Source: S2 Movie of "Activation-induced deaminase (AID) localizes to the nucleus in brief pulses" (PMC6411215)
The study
AID is a DNA-mutating enzyme that diversifies immunoglobulin genes and also helps erase DNA methylation marks. It has to act in the nucleus, but too much activity there can damage the genome. Most earlier work analysed cell populations; the authors instead film single living cultured human cells expressing fluorescently tagged AID, to study how its location is regulated.

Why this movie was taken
It repeats imaging first done with AID-mCherry, using a different tag, and adds a marker to tell nucleus from cytoplasm. The cells are human HT1080 fibrosarcoma cells, attached to a glass-bottom dish, in asynchronous culture with no drug treatment described. Green is wild-type AID-GFP; red is mKO2-CDT1, which labels the nucleus during G1 phase. Single merged two-colour panel, DeltaVision microscope, 37°C, 5% CO2. One frame every 10 min for 24 h; no clock is printed. The scale bar is labelled 90 (unit not printed, presumably µm).

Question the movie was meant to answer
Where is AID-GFP within individual living cells relative to the nucleus, and does its distribution change over time?

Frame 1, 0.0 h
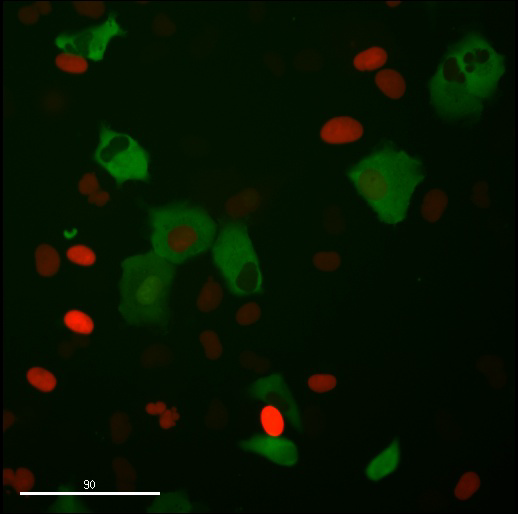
AID is being filmed as a protein split between two compartments. From other work, AID enters the nucleus by import, is exported by CRM1 through a C-terminal signal, is partly tethered in the cytoplasm, and is less stable in the nucleus. A mostly cytoplasmic pool would therefore limit mutation of the genome. mKO2-CDT1 builds up in G1 nuclei and is degraded as S phase begins, so it marks both the nucleus and cell-cycle stage. The movie asks whether each cell holds a fixed balance or shifts it over time.

At the start, cells already differ. Most AID-GFP cells exclude the protein from the nucleus: in the close-up, one cell has a nearly empty nucleus with little CDT1, and its neighbour has a CDT1-positive nucleus with AID around it. Next to them, a dimmer cell has nuclear AID-GFP at or above its cytoplasmic level, and its CDT1 is weak. Exclusion thus occurs with and without clear CDT1, so G1 alone does not set location. Many CDT1-positive cells have no visible AID-GFP, so expression is mosaic. A few nuclei are lobed or fragmented, possibly from abnormal division or death. One frame cannot show whether the nuclear-AID cell is stable or in transition.

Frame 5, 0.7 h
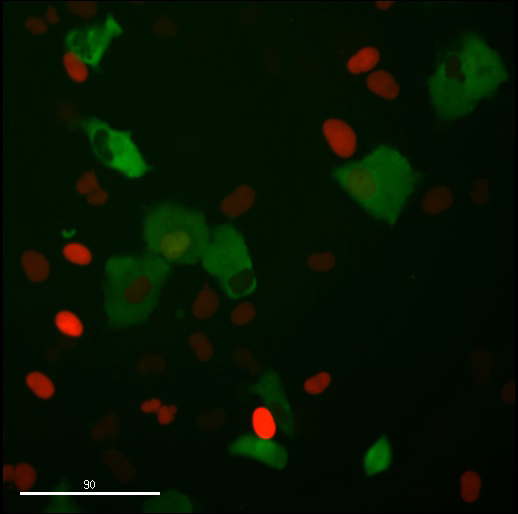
AID-GFP is crossing between compartments in three cells, and CDT1 crosses the other way, so the nuclear barrier itself probably opens and reseals. The cell that began with nuclear AID loses it: the signal weakens at 0.3 h and the nucleus excludes AID by 0.5 h. Its nuclear CDT1 rises over the same frames while a faint cytoplasmic CDT1 haze fades. Its neighbour above does the reverse. It excludes AID until 0.3 h, is near-even at 0.5 h and about 1.6 times the cytoplasmic level at 0.7 h, as nuclear CDT1 drops by some 40% and CDT1 becomes visible in its cytoplasm.

A change in CRM1 export alone would not release CDT1. Transient nuclear envelope rupture, known in other cells to mix nuclear and cytoplasmic proteins (PMC4962089), would explain both movements, though no envelope marker confirms it. Mixing alone would stop near even, so some AID is probably also held in the nucleus. Exit after resealing then fits export. In the upper-right pair, the right-hand cell also fills its dark, multi-lobed nucleus by 0.2 h and stays near-even to 0.7 h, while the adjoining nucleus remains sharply AID-poor, so focus does not explain it. No cell divides, and the third trio neighbour keeps excluding AID, so entry is set cell by cell.

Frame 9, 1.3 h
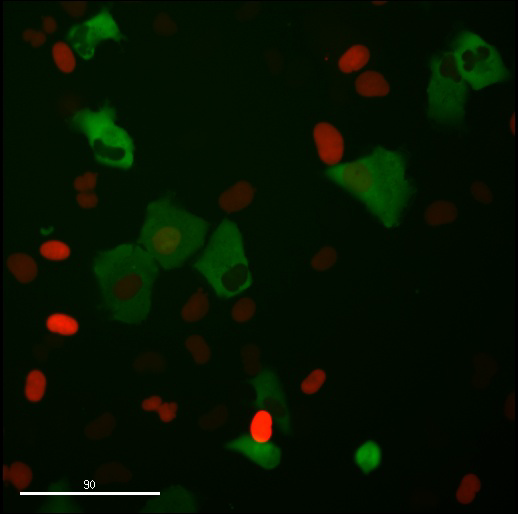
A third cell now clears AID, ending an episode that began with a nucleus already excluding AID. In the upper-right pair, the right-hand cell has AID spread almost evenly through 0.8 h. By 1.0 h its separate nuclear pieces stand out dark again, and by 1.3 h they are almost empty while the cytoplasm is clearly brighter. This fits net export of existing protein over roughly 20-30 min, with CRM1 the likely route once the barrier is closed. The cell stays spread, so post-mitotic nuclear re-formation is unlikely, and it has little visible CDT1, so such episodes do not require a clear G1 signal.

The central cell reverses and then repeats. At 0.8 h AID falls below the cytoplasmic level and nuclear CDT1 is back to full strength; at 1.0 h AID is nuclear again, CDT1 has dropped by about a third and cytoplasmic CDT1 has risen. This looks like resealing followed by a second opening. A nucleus without visible AID-GFP just below the trio, carrying small blebs, does the same at 0.8 h: its CDT1 falls by about 40%, spreads into the cytoplasm and returns within 10 min. The leak therefore does not depend on AID. The trio's other two cells and the bright cell above keep excluding AID, even as the bright cell's nucleus bends.

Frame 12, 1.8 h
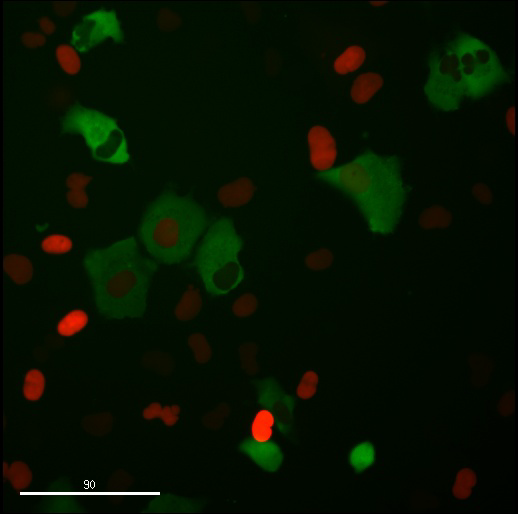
The central cell clears AID again, completing its transient nuclear episode. At 1.3 h its nucleus still holds AID at about 1.2 times the cytoplasmic level. By 1.5 h it holds only half the cytoplasmic level, the cytoplasm brightens modestly, and the nucleus stays depleted through 1.8 h. Including its partial reversal, the episode lasted about an hour, but this clearance took a single 10 min interval. CDT1 recovers in the nucleus as AID leaves and its cytoplasmic haze fades. The simplest reading is that the nuclear envelope has resealed, CDT1 is re-imported and AID is exported, probably through CRM1. Nuclear breakdown of AID alone would not explain the cytoplasmic gain, although the cell's slightly more compact shape may contribute to it.

Because CDT1 returns, AID has entered and left without mitosis or the lasting CDT1 loss expected at S-phase entry. The two trio neighbours and the upper-right cell that cleared AID keep excluding it. The triangular cell holds AID near-evenly between a CDT1-positive nucleus and its cytoplasm without a comparable CDT1 leak, showing that the balance is not always all-or-none and that an open barrier need not be its cause.

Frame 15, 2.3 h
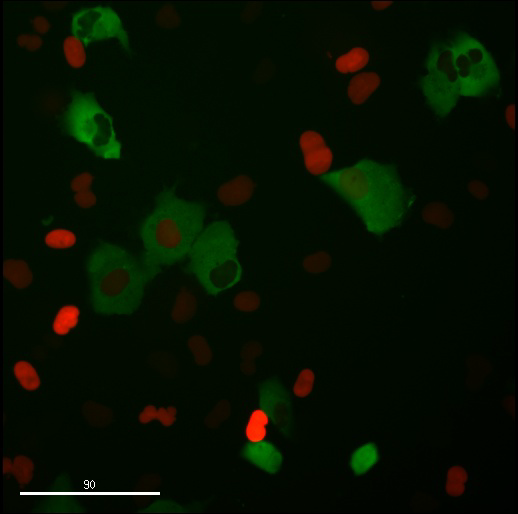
AID's balance between compartments holds steady over this half hour: no AID-expressing cell in view clearly switches. The three touching cells all keep AID out of the nucleus, including the two that had nuclear AID earlier. In those two, clearance has now lasted at least 50 min in one and more than 1.5 h in the other. Exclusion is probably the steadier state here, kept up by an intact envelope, continuing CRM1 export and cytoplasmic tethering against ongoing import.

The barrier is still not stable in every cell. The blebbed nucleus below the trio, without visible AID-GFP, loses about a fifth of its CDT1 at 2.3 h as a faint haze appears around it, a weaker repeat of its earlier leak. The triangular cell keeps AID near-even between compartments, so that balance can persist rather than being only a passing stage. The bright cell at upper left changes shape and its nucleus becomes indented, yet AID stays out, as it does from the multi-lobed nuclei at upper right, so deformation alone is not sufficient to open a nucleus. Two compact cells at the bottom show AID throughout without a dark nucleus, but their thickness could hide one.

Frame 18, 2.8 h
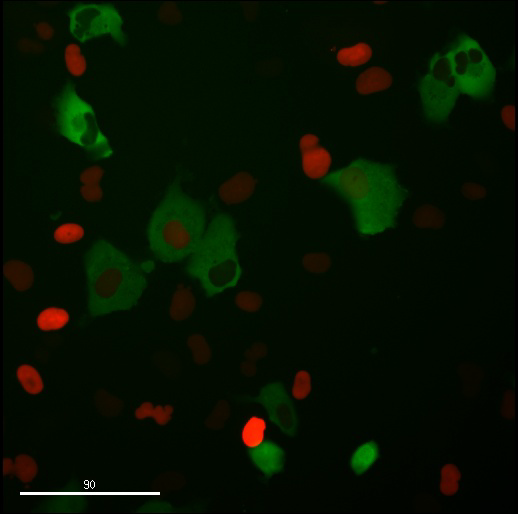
AID stays where it was in every cell whose nucleus can be read, so the quiet period now spans about an hour. The three neighbouring cells still exclude it, including the two with earlier nuclear episodes. Two of them are pulling apart: the thin contact between them narrows, and by 2.8 h only a small rounded piece of AID-containing cytoplasm sits in the gap, probably a retracting protrusion or a remnant of one. Both keep AID-poor nuclei, so losing this contact does not trigger entry, and exclusion seems to be maintained within each cell. The triangular cell also holds its near-even balance while its edges reshape.

Near the upper left, a bilobed nucleus without visible AID stays bright through 2.7 h, then dims sharply in the single step to 2.8 h while a CDT1 haze fills the cell around it. The adjacent nuclei stay bright, so focus is an unlikely cause. Release into the cytoplasm argues against simple CDT1 degradation at S-phase entry and fits another sudden opening of a nuclear envelope. The CDT1-positive nuclei in the AID-expressing cells show no comparable loss, so this interval cannot test whether S-phase entry alters AID location.

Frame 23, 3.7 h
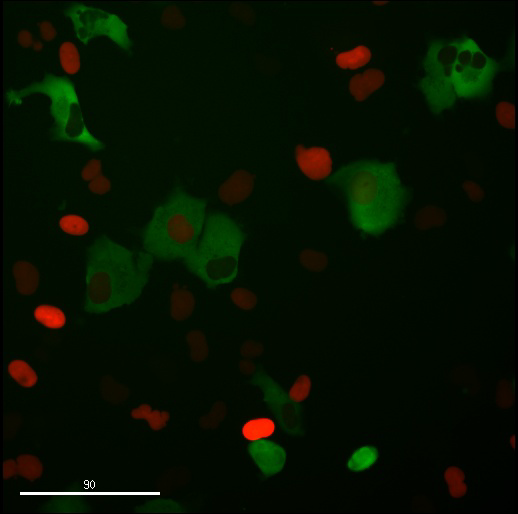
The AID-expressing cells move and reshape, but AID stays in its existing compartments in every clearly readable cell, extending the quiet period to nearly two hours. The two central cells that had nuclear episodes now have clearance times of about two and three hours. Because single cells switched within 10–20 min earlier, this duration suggests that exclusion is actively held, probably by ongoing export and cytoplasmic retention, with brief departures.

The bright upper-left cell sends out a long process and its nucleus elongates, yet AID stays out, so a migrating cell can deform its nucleus without losing compartment control. The separating neighbours touch again: the rounded piece between them becomes continuous with the left cell, so it was probably a live protrusion rather than a detached remnant. Neither contact loss nor renewed contact brings AID in. The triangular cell keeps its intermediate nuclear level, a second lasting balance. The compact bottom cells show more internal outline, but AID's location there remains unclear.

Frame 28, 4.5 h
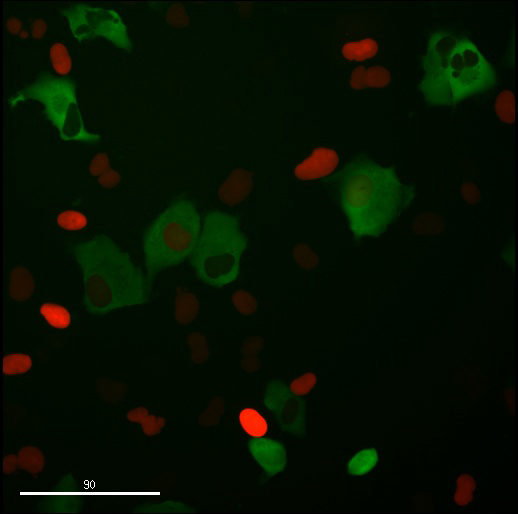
AID stays in its existing compartments in every cell whose nucleus can be read, so the quiet period now spans more than two and a half hours. The two central cells with earlier nuclear episodes have excluded AID for about three and four hours. Since AID crossed within 10-20 min earlier, such long exclusion probably reflects a closed envelope with continuous export and cytoplasmic retention, rather than slow import.

The cells' edges remain far more active than AID's distribution. The left neighbour withdraws its protrusion by 3.8 h, opening a gap. By 4.3 h the central cell has reached back across with its own tapered process, yet both nuclei stay AID-poor. The dim cell near the bottom also pulls in its long tail and broadens without AID entering its nucleus. The triangular cell keeps its near-even balance.

CDT1 is now declining in the left cell, to about half its level after clearance at 0.7 h, and AID remains out. The fall is gradual, so S-phase entry is possible but not established. In the central cell CDT1 dips slightly at 4.5 h and rises a little in the cytoplasm, with almost no AID gain, perhaps a very small leak. The compact bottom cells remain unreadable.

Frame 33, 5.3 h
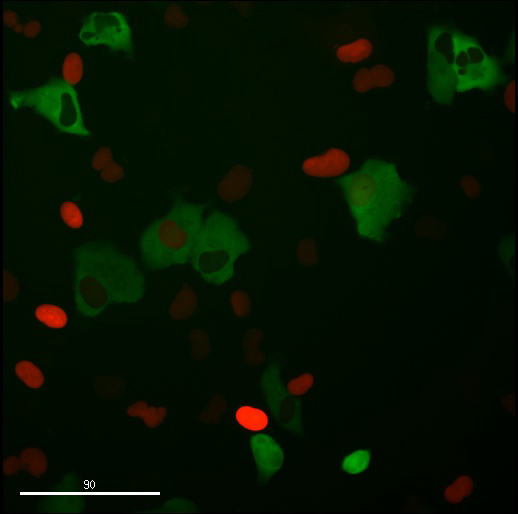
AID briefly re-enters the central CDT1-positive nucleus, breaking more than three and a half hours of exclusion. Its nuclear level is half the cytoplasmic level at 5.0 h, about 0.8 of it at 5.2 h, and half again by 5.3 h. A bright patch, possibly a nucleolus, appears inside the nucleus only in that frame, and the nuclear outline stays sharp. This argues against cytoplasm merely lying over the nucleus and makes it a real pulse lasting no more than about 20 min. CDT1 hardly changes at 5.2 h, so if the envelope opened, it had probably resealed before AID was cleared; a short shift in import or export remains possible.

That same cell withdraws its tapered process and becomes broader, reopening the gap to its left neighbour, whose nucleus stays AID-poor. The dim lower cell stretches out again with AID still excluded. Exclusion otherwise holds through repeated remodelling, probably by export and cytoplasmic retention.

The triangular cell keeps AID near-even. In the left compact bottom cell, a rounded outline, probably the nucleus, is now clearer and contains AID close to the cytoplasmic level, though cell thickness still makes this uncertain.

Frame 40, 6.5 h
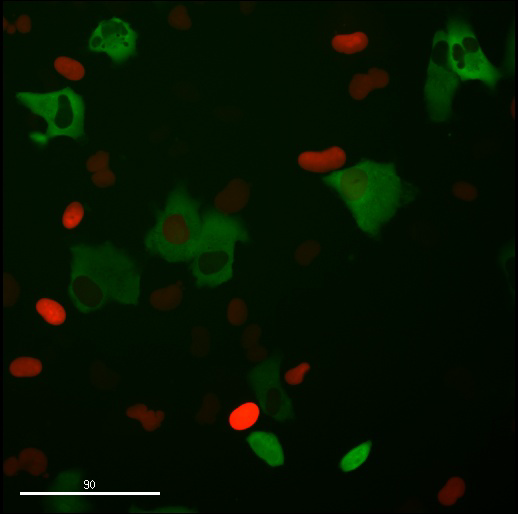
AID-GFP is held out of the nucleus in most readable expressing cells over this hour. The left trio cell has now excluded AID for about six hours. The central cell stays AID-poor after its single-frame pulse at 5.2 h, so that episode was complete in itself and did not start a run of entries. Exclusion probably reflects export and cytoplasmic retention outpacing import across a closed envelope.

The left neighbour extends a lobe to the central cell by 5.7 h and withdraws again by 6.5 h, without AID entering either nucleus. Its CDT1 keeps fading, to roughly a third of its early level, and AID is still excluded. This may be a slow passage out of G1, although a drop at S-phase entry would be expected to be quicker. The bright upper-left cell remodels into separate protrusions around an indented nucleus that still excludes AID.

The triangular cell keeps AID near-even. The two compact bottom cells lengthen into spindles, yet neither reveals a dark nucleus. This modestly supports near-even AID in them, although the cells may still be too thick to tell. Neither divides here.

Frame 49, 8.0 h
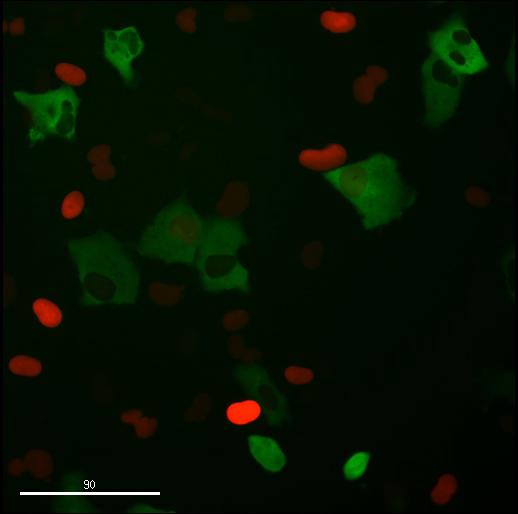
AID is moving into the nucleus again in the central CDT1-positive cell, a little under three hours after its brief pulse at 5.2 h. Its nucleus stays clearly AID-poor through 7.8 h, then holds about 0.8 of the cytoplasmic level at 8.0 h while the cytoplasm dims. In the same 10 min nuclear CDT1 falls by about a fifth and cytoplasmic CDT1 rises. Two proteins that normally sit on opposite sides of the envelope thus mix at once, which favours another transient opening of the nuclear barrier over a change in AID's own export. The trigger is not visible, and with no envelope marker rupture is an inference. The cell has not divided, so mitosis does not explain it. Whether this entry lasts is not yet known.

Both neighbours keep excluding AID, so the event is again private to one cell. The left neighbour does so although its CDT1 has fallen to about a fifth of its early level. The bright upper-left cell's nucleus narrows into apparent lobes without AID filling it, and the triangular cell keeps AID near-even.

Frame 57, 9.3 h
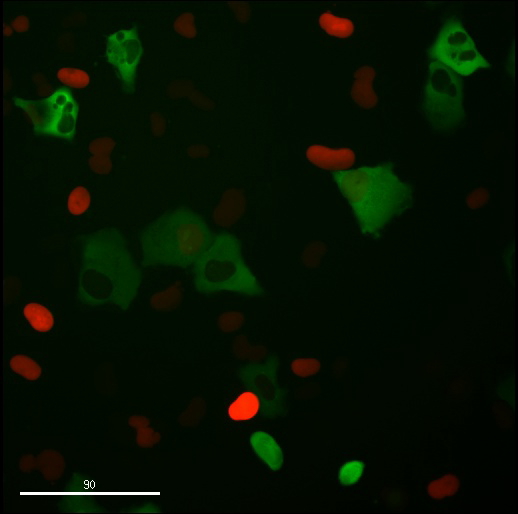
AID is now pulsing in and out of two separate cells. In the central CDT1-positive cell, the nucleus is even with the cytoplasm at 8.3 h, still mostly filled at 8.5 h, losing AID at 8.7 h and clearly depleted at 8.8-9.0 h as the cytoplasm brightens. By 9.2 h AID is back, and it is near-even at 9.3 h. At 9.2 h nuclear CDT1 drops by about a quarter and its cytoplasmic signal doubles, again pointing to a breached envelope that reseals before export empties the nucleus. The close spacing suggests a weak or incompletely repaired site. One or two brighter patches appear inside when AID is nuclear, possibly nucleoli, where other work has found AID.

The bright upper-right cell also takes AID into its nuclear pieces, partly at 8.2-8.3 h and almost completely by 9.0 h, before they are dark again at 9.3 h. Its pieces fill unequally at first, while the adjacent cell's nucleus stays sharply dark, so this is entry rather than a focus change. The two cells pulse out of step, and the central cell's trio neighbours keep excluding AID, so no shared signal or mitosis is needed.

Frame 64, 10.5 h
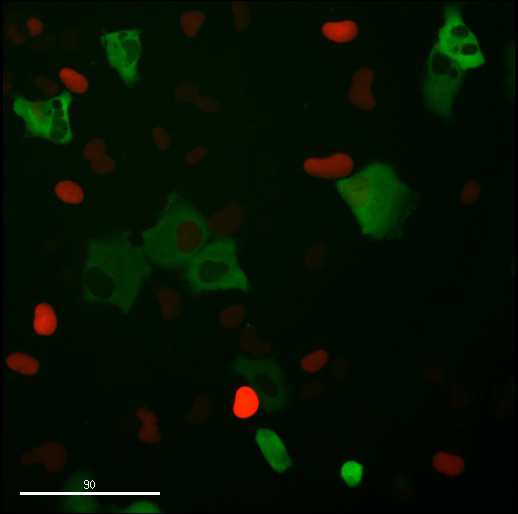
AID leaves the central CDT1-positive nucleus again, ending its second closely spaced pulse, and this time it stays out. The nucleus is near-even at 9.3 h but holds only half the cytoplasmic level one frame later, at 9.5 h, and remains depleted through 10.5 h. CDT1 has meanwhile returned to the nucleus after its dip at 9.2 h. Together these fit a resealed envelope, with CDT1 re-imported and AID exported within about 10 min, probably by CRM1, rather than broken down in the nucleus. The brighter intranuclear patches vanish with the rest of the nuclear AID, so if they are nucleoli, AID is held there only loosely. The hour of renewed exclusion suggests the repair has held.

CDT1 is still clear in this nucleus, at about half its starting level, so both entry and exit occurred without a sharp S-phase transition. Both neighbours still exclude AID while their edges keep remodelling, and the triangular cell keeps AID near-even. The right-hand compact bottom cell rounds up from about 10.0 h, possibly approaching mitosis or simply contracting; no division is visible.

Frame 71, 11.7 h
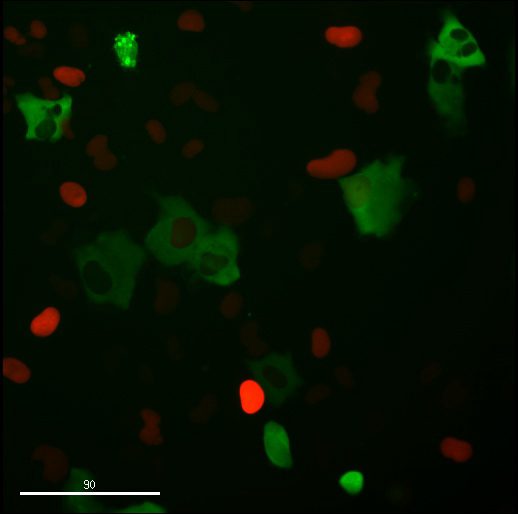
A bright AID-expressing cell near the upper edge collapses, probably by apoptosis. Its outline becomes irregular by 11.0 h, and by 11.3 h it has shrunk into a cluster of bright, bleb-like beads that persists through 11.7 h. Blebbing of this kind usually reflects actomyosin contraction after caspase activation, but no death marker is present to confirm it. The brighter AID-GFP probably reflects cytoplasm packed into a smaller volume, and with no nucleus discernible this is not evidence of AID import. AID still looked depleted from its nucleus at 10.5 h, so no nuclear influx is seen before the collapse, and the cause is unknown.

The central CDT1-positive cell has now kept AID out for about two hours after its pulses, supporting a return to export-dominated control. Its lower-right neighbour contracts and its nuclear area turns patchy from about 11.3 h; overlying cytoplasm could explain this, so I would not call entry. The triangular cell keeps intermediate nuclear AID. The rounded bottom cell has not divided, which now favours contraction over mitosis.

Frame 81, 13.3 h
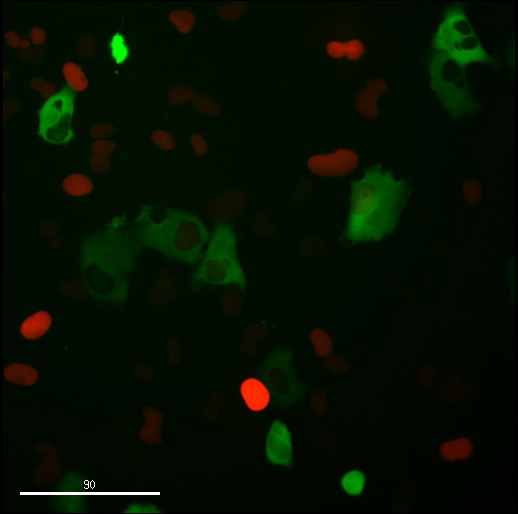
AID stays excluded from the central CDT1-positive nucleus, which has now been clear for nearly four hours since its pulses, even as that cell withdraws from its left neighbour. By 13.3 h both facing edges have become ragged and ruffled. This again separates local edge remodelling from control of AID import and export.

The lower-right neighbour's nucleus resolves from a patchy area into a rounder outline that still contains some AID. It is less empty than the nucleus above, so a partial return of AID is possible, but cytoplasm over a contracted cell could look the same. The bright upper-left cell narrows and its nucleus is pushed against one side, yet AID stays out. The triangular cell keeps its intermediate balance.

The collapsed cell condenses from beads into one dense mass by about 12.2 h and has a separate small fragment from 12.5 h. This strengthens the case for apoptosis with release of an apoptotic body, and its intense AID-GFP still says nothing about nuclear import.

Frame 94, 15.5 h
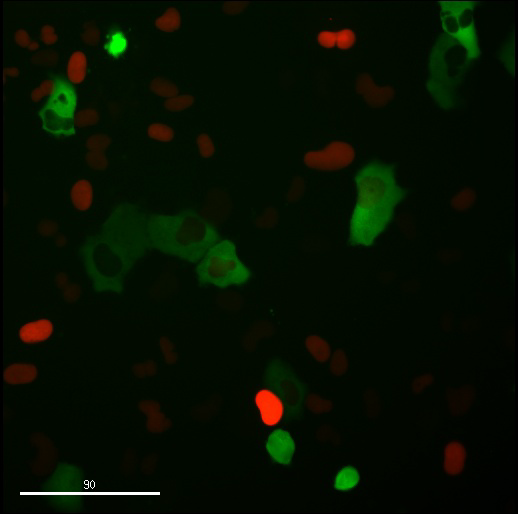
AID export and retention keep control over this two-hour stretch, with no clear switch in any readable cell. The central nucleus stays AID-poor and has now been clear for about six hours since its pulses, longer than its exclusion on either side of the 5.2 h pulse. Its switching therefore comes irregularly, rather than at a steady rhythm. Its CDT1 continues a slow decline and is now only about a fifth of the starting level, without letting AID in. The left neighbour spreads back into contact with it, and both still exclude AID, so contact again does not set location.

The lower-right neighbour compacts further, and its nuclear area becomes an irregular, lobed outline with uneven AID. This favours a folded nucleus partly covered by cytoplasm over a clean new entry, though a partial return remains possible. CDT1 is rising in that nucleus, to about twice its level two hours before, although no division was seen. The triangular cell keeps AID near-even.

The collapsed cell never re-spreads and remains a dense mass with small fragments, supporting death. The rounded right-hand bottom cell has still not divided after about five hours, making mitosis unlikely, and its compact neighbour broadens without revealing an AID-poor nucleus.

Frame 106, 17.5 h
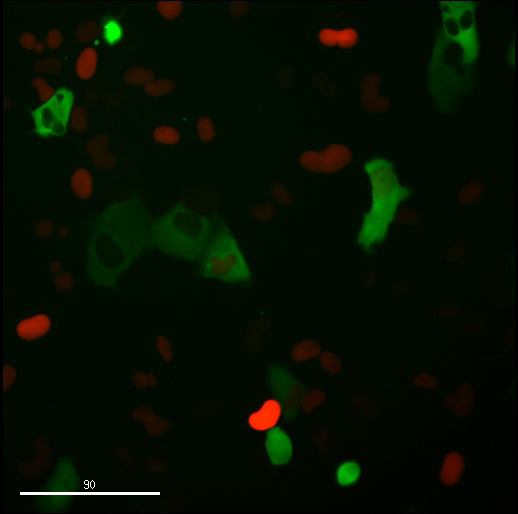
AID briefly re-enters the central nucleus, ending more than six hours of exclusion. The nucleus is AID-poor at 16.0 h, about 0.86 of the cytoplasmic level at 16.2 h with bright internal patches, partly cleared at 16.3 h and clearly depleted by 16.5 h with the cytoplasm brighter. The reciprocal change fits another redistribution of existing protein, followed by export, probably by CRM1. This pulse stands alone so far, so the cell's episodes vary in length and spacing. CDT1 was already faint before the pulse, at less than a fifth of its starting level, so it cannot show whether the envelope opened this time. AID entry is therefore not confined to nuclei with strong CDT1, and the further weakening by 17.5 h continues a slow decline rather than starting one.

The left neighbour excludes AID throughout. The lower-right neighbour's nucleus sharpens into a lobed, increasingly CDT1-positive outline with less AID than the cytoplasm, which favours a folded nucleus over sustained re-entry. The bright upper-left cell now shows several AID-poor compartments, probably nuclear lobes or pieces. The triangular cell narrows yet keeps substantial nuclear AID.

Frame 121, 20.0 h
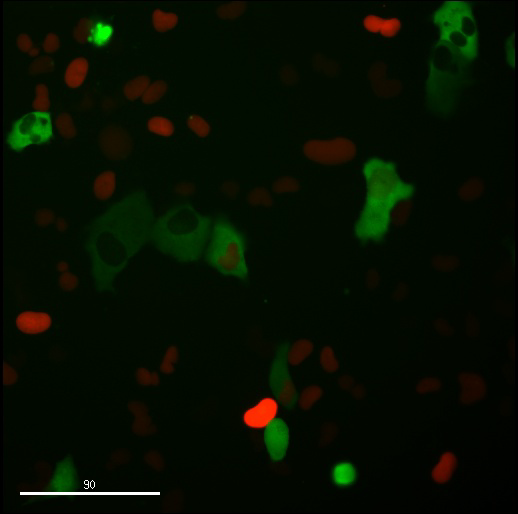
AID stays out of the central nucleus for another two and a half hours, while CDT1 there ends a fade of many hours and is almost invisible. The left neighbour lost its CDT1 earlier in the day and also excludes AID, so a low-CDT1 nucleus does not by itself admit the protein. Because both declines were slow rather than abrupt, they mark S-phase entry only weakly; lower CDT1 production is another possibility.

Cells without visible AID-GFP are cycling nearby. Just above the central cell, a faint CDT1 nucleus disperses at about 17 h and gives way to two small nuclei by 19.2 h, which then gain CDT1, fitting mitosis and daughters entering G1. Farther up and left, a bilobed nucleus loses its boundary by 18.3 h as CDT1 spreads, then gathers into a large, dim disc. This probably reflects envelope breakdown and mitotic rounding, because the CDT1 stays dispersed for well over an hour instead of returning to the original nucleus. No division follows yet.

The lower-right neighbour's CDT1-positive nucleus remains AID-poor, and the triangular cell broadens with near-even AID. Mitosis thus remains untested for AID itself.

